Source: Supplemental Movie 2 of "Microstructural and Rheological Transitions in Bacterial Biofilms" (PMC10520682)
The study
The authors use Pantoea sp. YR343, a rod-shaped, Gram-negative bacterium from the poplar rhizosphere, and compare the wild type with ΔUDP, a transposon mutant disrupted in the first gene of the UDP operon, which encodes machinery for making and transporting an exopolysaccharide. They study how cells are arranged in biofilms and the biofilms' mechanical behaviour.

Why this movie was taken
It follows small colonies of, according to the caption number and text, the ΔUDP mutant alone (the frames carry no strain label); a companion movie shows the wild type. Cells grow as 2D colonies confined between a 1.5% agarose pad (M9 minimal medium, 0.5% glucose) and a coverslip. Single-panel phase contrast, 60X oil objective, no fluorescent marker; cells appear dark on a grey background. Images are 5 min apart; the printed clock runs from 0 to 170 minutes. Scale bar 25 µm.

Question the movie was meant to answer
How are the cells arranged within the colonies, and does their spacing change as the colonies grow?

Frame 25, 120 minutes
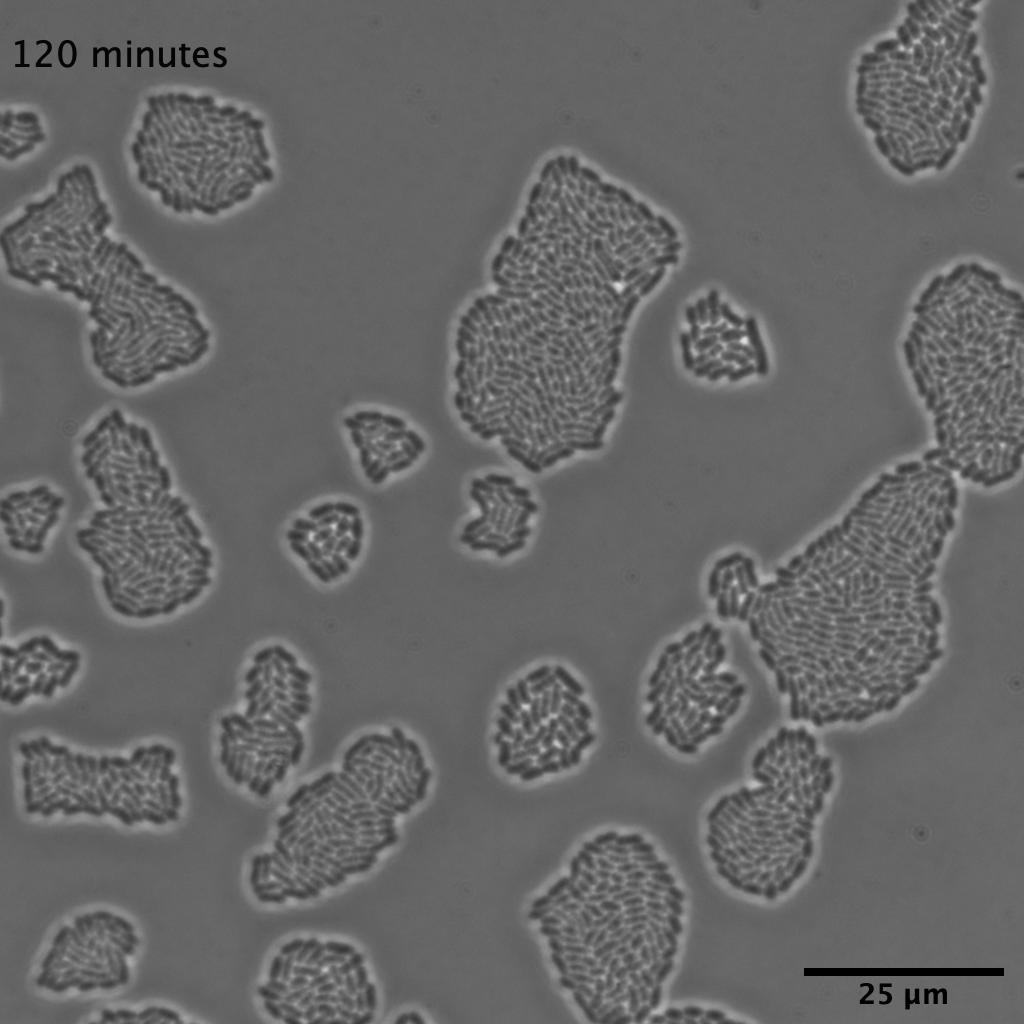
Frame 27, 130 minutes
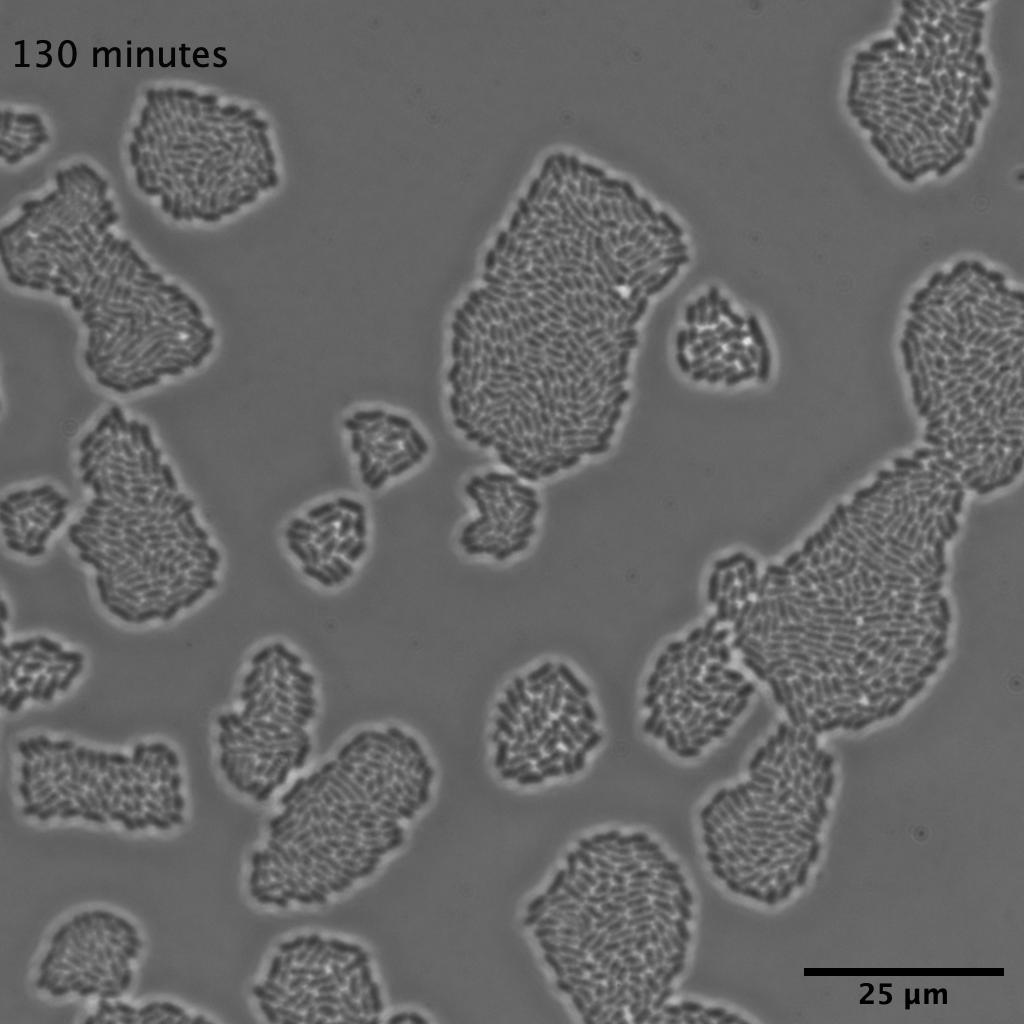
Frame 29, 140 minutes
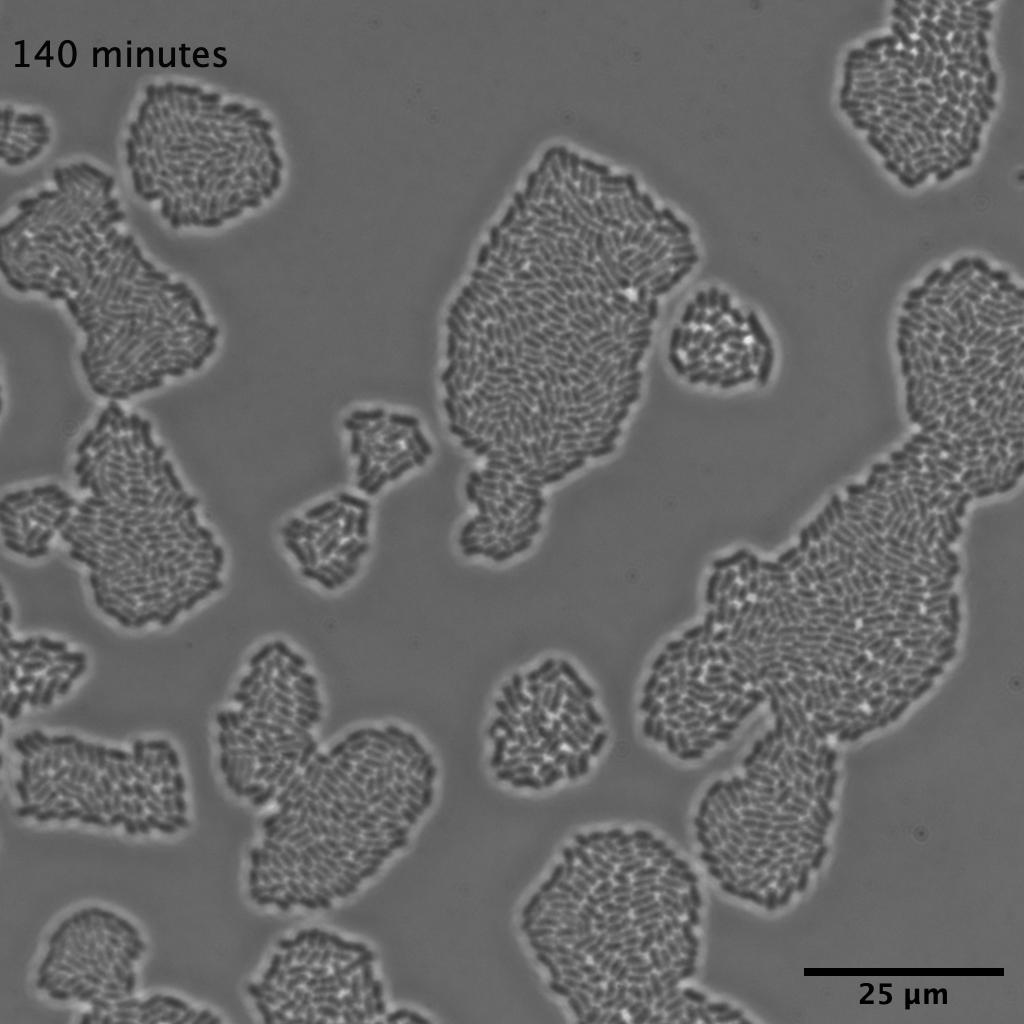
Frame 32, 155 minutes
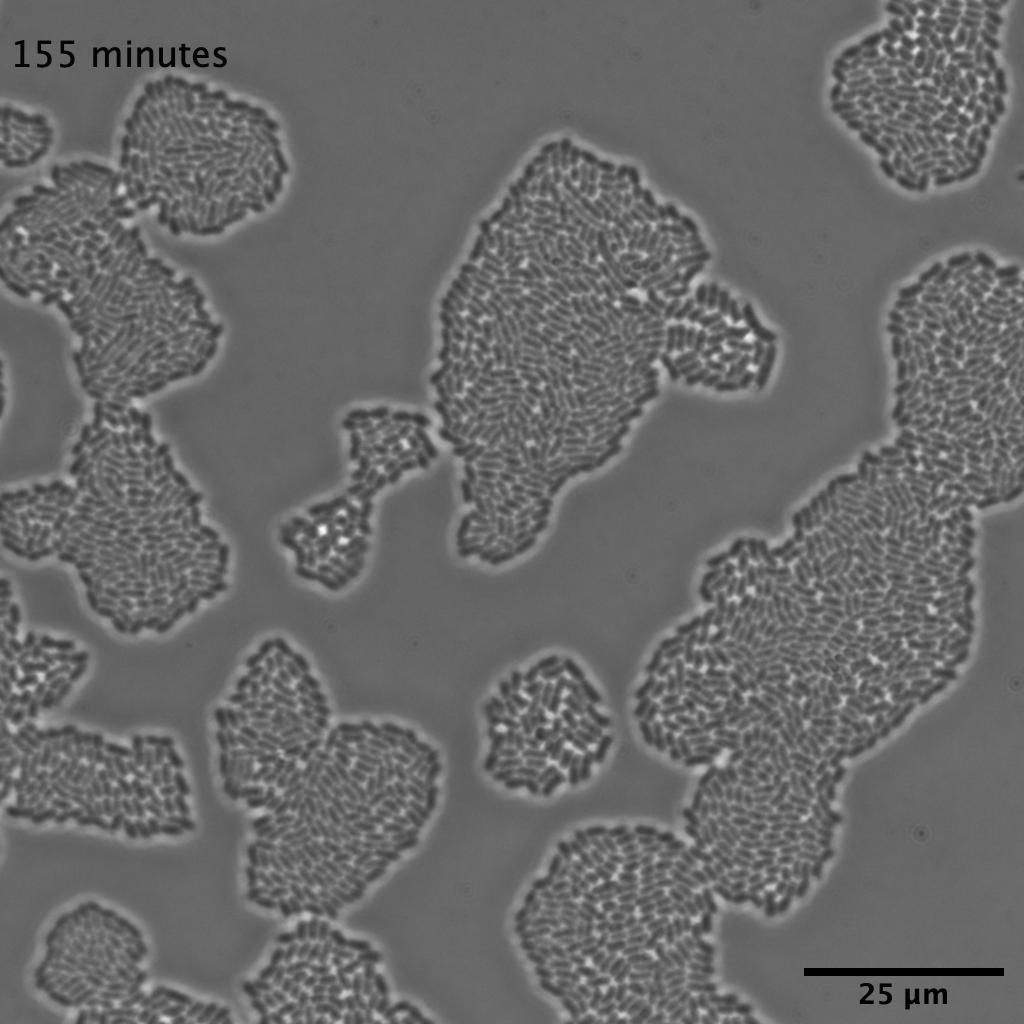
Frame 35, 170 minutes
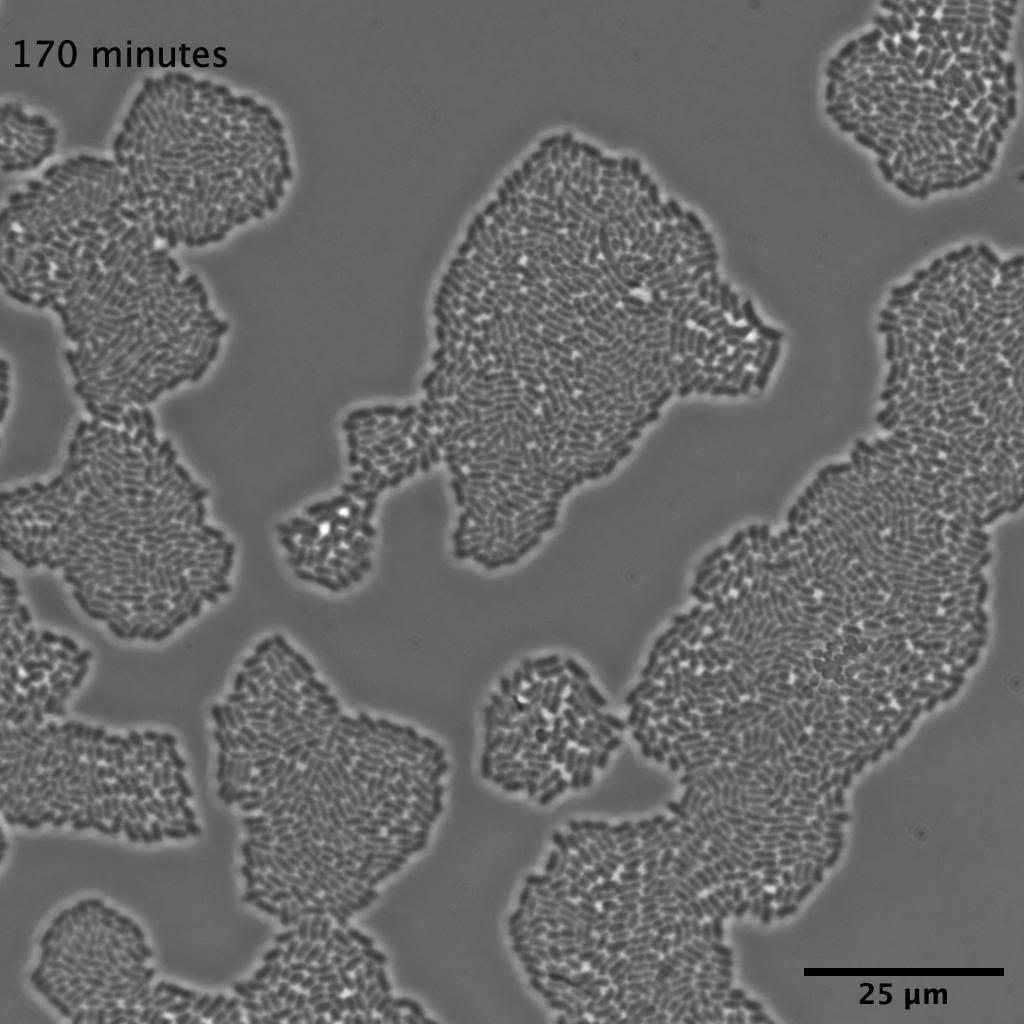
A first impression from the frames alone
The patch of dark, sharply outlined rods starts where three colonies have just fused, and not in the similarly broad central colony. Seen: a few sharply outlined rods at 155 min become a spreading patch several µm across by 170 min. It lies in the part of the sheet newly boxed in by the oval lobe and the colony below, whose slit and mouth pocket close at 150-165 min. The broad central colony, which keeps longer free edges, shows no such patch. Known: confined E. coli monolayers leave the plane when growth stress exceeds the hold of the agarose. Inference: fusion may trigger the second layer by removing nearby free edge and abruptly raising local pressure, so neighbour layout and not only colony size would set the onset. A spreading lysis focus (for example prophage induction) could also look like this in phase contrast. There is one event only.

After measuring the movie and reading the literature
Second cell layer starts inside a bacterial sheet
Near the end of one movie, a patch in the largest bacterial sheet begins what looks like a second layer, as already known for confined colonies, and a smaller pile-up appears at the same time in the central colony said to lack one, so fusion as the trigger is not shown.

What cannot be tested comes first. There is no z-stack, no viability dye and no second ΔUDP movie, so neither the height of the cells nor the cause of the patch is shown. The checks on an abrupt effect of fusion that could be made came out against it.

Bacteria between glass and agarose spread first as one layer; when the interior can no longer push outwards, cells leave the plane. The patch in the largest sheet looks like that. Overlapping outlines begin at about 150 min, are clear at 155 and form a cluster several µm long by 170 min. In-plane expansion there falls from 5.8% per 5 min to about zero. Among 142 overlapping interior discs over the last 10 min, only one was lower, and it lies on the same patch. No ghosts or cleared area suggest lysis, though it is not excluded.

Some measurements were weaker. A texture detector did not pick out the patch, and five places ranked lower on a first expansion map. Those five are closing seams, where a shrinking gap gives negative values; none shows overlapping cells.

The contrast with the central colony does not hold. It has its own small group of overlapping, ring-like cells from 150-155 min, beside a filament and a void, with a local drop in expansion. It is much smaller and does not clearly spread.

The proposed mechanism was sudden loss of nearby free edge. The nearest edge is the outer margin, not the slit, in 12 of 12 frames, and its distance rises smoothly. Expansion was falling before the slit closed. None of 6 fresh seams shows overlap at the contact, although they were followed only 5-20 min. Fusion may still add bulk, and the small site appeared as a neighbour touched. Depth alone also fails: the central colony's deepest point is at least as deep and remains flat. One clear and one weak event cannot assign a cause.

In one closely viewed colony in each of the other movies, overlap occurs without contact in view, but those strains make more matrix.

The passages read in the source paper do not mention layering in ΔUDP; Figure 1D ends at 150 min and Figure S1 shows only the packing method. Grant et al. already reported second layers at colony centres and often where colonies collide. Duvernoy et al. and Su et al. describe the same transition. Only the species and this unreplicated case remain.

Verdict: probably an ordinary second-layer onset, one clear patch; the claimed absence elsewhere is wrong and fusion as trigger is not demonstrated.

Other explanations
1) Overall depth or size of the sheet sets onset, fusion only adds area: about 0.45. For: smooth deepening and smooth decline of expansion. Against: the central colony's deepest point is at least as deep and shows no overlap.
2) Local imperfection (tilted cells, filament, void, pad irregularity) sets the exact site: about 0.3, compatible with 1. For: the small site adjoins a filament and a void; dark, possibly tilted cells lie near the patch before onset. Against: many similar irregularities show nothing. Not separable here.
3) Lysis or prophage focus: about 0.05. For: expansion stops locally. Against: no ghosts, debris or enlarging clearing seen; outlines accumulate. No dye, so not excluded.
4) Local growth arrest without layering: about 0.04. Explains zero expansion, not overlap.
5) Focus or compression artefact: about 0.03. Local and progressive over 5 frames.

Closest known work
PMC4208374 (Grant 2014; opened), the nearest: E. coli between glass and agarose; invasion near the centre of isolated colonies, and for colliding colonies 'often occurred at the contact point', in experiment and simulation. Same: second layer, and the fusion idea. Differs: E. coli, about 250 cells at 1.5% agarose, focal planes; here Pantoea, a much larger merged sheet, and no overlap at 6 of 6 fresh seams inspected. Left as new: only species, mutant and this unreplicated case.
PMC5856753 (Duvernoy 2018; opened): E. coli and P. aeruginosa under agarose; second-layer onset size set by adhesion. No fusion in the passages read.
PMC3498271 (Su 2012; opened): E. coli on agar; central second layer denser in phase contrast, outer monolayer ring about 20 µm. No fusion in the passages read.
PMC11754464 (Myxococcus layers; not opened, abstract opening only): local polar order as trigger.

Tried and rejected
Whole-field texture detector failed to single out the patch. First mask left interiors empty; its zero distances were discarded and the mask remade. Divergence map: of the 8 lowest sites, 6 lie at closing seams, inspected, no overlap at any; 1, (66,750), is near an outer edge, finely textured and unresolved; 1 is the patch. Dark round cells in the small colony near (545,720) precede contact and do not spread; nature unresolved.

